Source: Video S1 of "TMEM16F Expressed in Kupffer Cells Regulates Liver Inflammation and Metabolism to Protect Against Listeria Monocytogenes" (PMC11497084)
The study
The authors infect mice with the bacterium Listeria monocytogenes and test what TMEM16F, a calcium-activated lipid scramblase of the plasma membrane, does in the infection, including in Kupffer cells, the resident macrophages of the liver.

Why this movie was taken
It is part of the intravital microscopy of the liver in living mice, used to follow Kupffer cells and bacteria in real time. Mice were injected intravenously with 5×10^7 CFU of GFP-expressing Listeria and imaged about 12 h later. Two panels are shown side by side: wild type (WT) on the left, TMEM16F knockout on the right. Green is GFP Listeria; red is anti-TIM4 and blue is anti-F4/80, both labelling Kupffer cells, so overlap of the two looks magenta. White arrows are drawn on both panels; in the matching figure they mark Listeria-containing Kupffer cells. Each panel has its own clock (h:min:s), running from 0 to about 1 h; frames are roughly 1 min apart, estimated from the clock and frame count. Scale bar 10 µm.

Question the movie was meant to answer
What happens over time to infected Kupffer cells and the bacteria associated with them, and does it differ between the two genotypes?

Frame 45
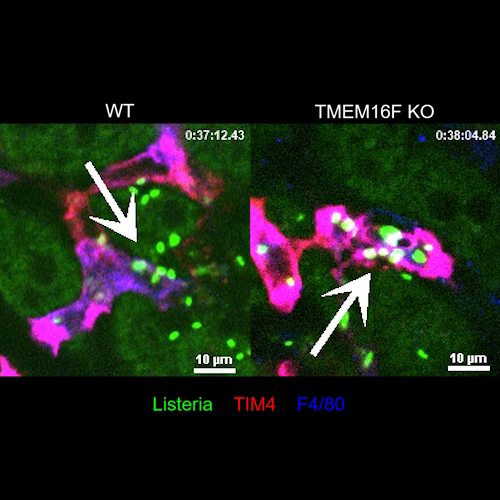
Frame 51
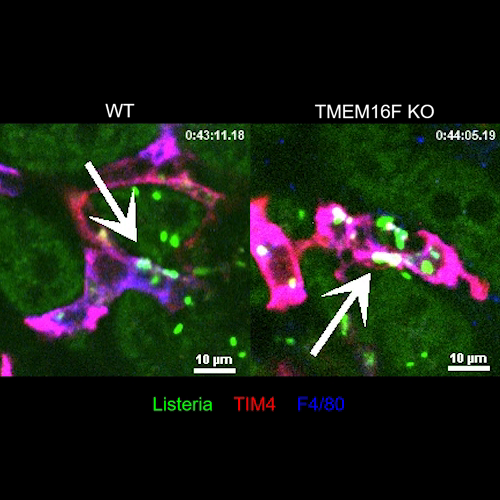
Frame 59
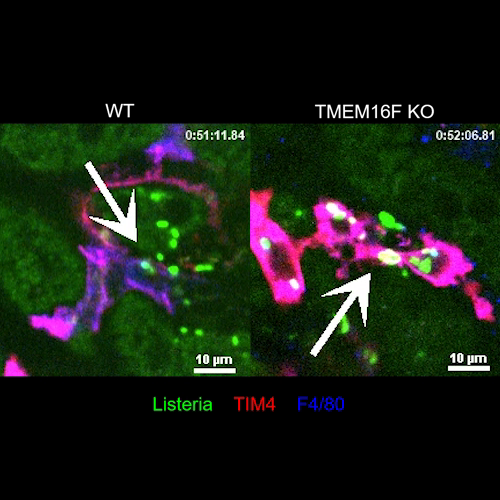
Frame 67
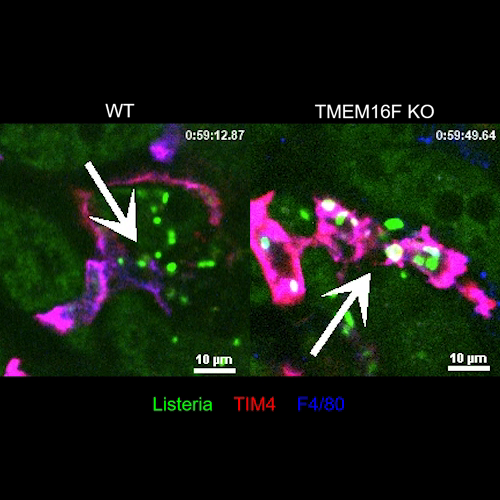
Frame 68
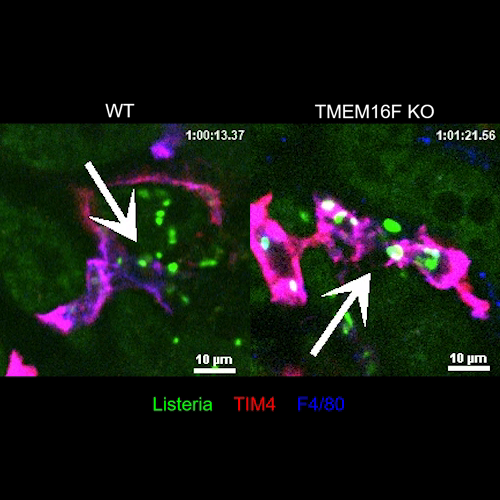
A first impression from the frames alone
The infected knockout Kupffer cell splits in sequence: first its upper membrane arm, then the bacteria-bearing lower bridge. Seen: from about 40 min the cell is a loop of strands around a dark gap. The upper arm, which arches toward the upper bacterial cluster at about 47 min, is lost or collapses by about 52 min. The lower TIM4-positive bridge is continuous at 55 min and absent by 57 min, and it stays absent to 61 min. The hepatocyte nuclei and the neighbour's own bridge hold their appearance over this time. The left lobe becomes lacy while the right lobe keeps strong label, and short spikes remain around the bacterial ball at the break. Inference: this is stepwise tearing or fragmentation of a heavily loaded macrophage, perhaps where membrane was thinned by vacuoles and bacteria. Failed calcium-triggered membrane repair without the scramblase would fit. It is one cell with no leakage reporter, so genotype causation is not shown.

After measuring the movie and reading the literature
Infected knockout liver macrophage splits, as already reported
In one imaged slice, one heavily infected liver macrophage lacking TMEM16F loses a faint upper strand and then its bright bacteria-carrying link, leaving two lobes; the paper already shows this cell as its example of fragmentation, and complete separation and cause are untested.

What cannot be tested comes first. This movie has one plane, one knockout cell, no leakage dye and only about five minutes after the break, so it cannot show that the cell fully separated, whether it was already dead, or that missing TMEM16F was the cause.

What is seen is simpler. A Kupffer cell packed with Listeria forms two lobes joined by a bright lower bridge carrying bacteria and by a faint upper arm. The arm fades to near background by about 47-49 min, though it flickers back in places. The bridge stays strong until 55:04 and then falls over two frames in both labels, TIM4 from 228 to 64 and F4/80 from 180 to 38. At thresholds of 100 and above, two large pieces are counted in 6 of 6 remaining frames. The neighbouring macrophage, its bridge and the hepatocyte nuclei stay steady. So the lower break is a real change in the plane; the arm-first order is likely but soft.

Four results speak against a stronger reading. The same cell already looked like three pieces at 36 min, and a refocus at frame 45 showed it was one. Signal in the gap stays above matched empty tissue, and at the lowest threshold the lobes join in 2 or 3 of 6 frames. A wild-type arm also lost its link, to F4/80 35, and partly regained it within about four minutes. Part of the left lobe's final dimming is shared by the whole last frame. I therefore put complete separation at 45%.

Failed membrane repair fits the paper's argument, but nothing in this movie measures it. In Video 2 one knockout cell takes up propidium iodide at about 36 min, before its outline breaks up, and its arrowed wild-type partner does not; the two-link sequence is absent there. The cell here may have died first and come apart afterwards. Bacterial load is not matched between the two panels.

The paper already owns the finding. Its text reports rupture and fragmentation, its supplement gives this movie that title, and Figure 7D shows this same cell joined, narrowed and then outlined as two pieces. Figures 7E and 7G count lytic and dye-positive cells: more in knockout, yet some in wild type. Other reports of fragmenting cells, such as T cells torn by Kupffer cells, differ in cell and trigger. What is left is a probable order of strand loss in 1 cell, and a useful warning that focus alone can make this cell appear broken.

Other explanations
(1) Link moved out of plane or thinned temporarily: for, the false split in this cell, WT dip and F4/80 recovery, residual above null, only 5 min of follow-up; against, stable neighbour and nuclei and a larger, two-label drop. About 25%.
(2) One lobe retracts, leaving a thin tether: for, stump edge moves 381->386 px and a faint strand is seen at 63-66; against, small movement, and the left lobe turns lacy. May coexist; about 30% contributes.
(3) Lytic death first, breakage of a corpse afterwards: for, in Video 2 PI enters a KO cell at about 36 min, before its TIM4 outline breaks up; against, the right lobe keeps label and area up to frame 67, which does not show it is intact. About 40%; compatible with fragmentation.
(4) Two touching Kupffer cells separate: no nuclear or cytosolic marker to exclude it; about 15%.
(5) Bacterial load rather than genotype: 1 KO against 1 WT cell, not load-matched; the WT cell also thins (F4/80 area 4,168 px at frame 44 to 2,645 at 68). Cannot be separated here.

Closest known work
Nearest: PMC11497084, the source (opened): same cell, same split, already named and counted. Left as new: only the probable arm-before-bridge order in 1 cell, plus the focus caution.
PMC5585239 (opened): Kupffer cells rip fragments off crawling antibody-coated iNKT cells in living liver; same organ, but the broken cell is a T cell and the trigger is antibody.
PMC10723291 (opened): a migrating C. elegans leader cell fragments without Rac signalling; different cell and cause, no infection.
PMC6215411 (abstract only): membrane repair after listeriolysin O in culture; no splitting.
Searches gave no other report of stepwise splitting of an infected Kupffer cell, within titles and abstracts of open papers.

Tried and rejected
Plane jump or splice at the break: not supported, frame difference 11.8-12.6 at frames 62-64 against 25.9 at the true refocus, neighbour steady; a small local z-shift is not excluded. Bleaching: neighbour mean TIM4 120->116 and F4/80 93->95 across frames 62-64. Single-label artefact: both labels drop. Split dated to 30-36 min: rejected as focal drift. Piece count as a KO-specific test: rejected, WT fails it too. Left-lobe area loss through frame 68 as evidence of selective breakdown: withdrawn in part, last frame is dim overall. 'WT never loses a link': withdrawn after a check. Sequence in Video 2: not found. A check failed on a missing module.

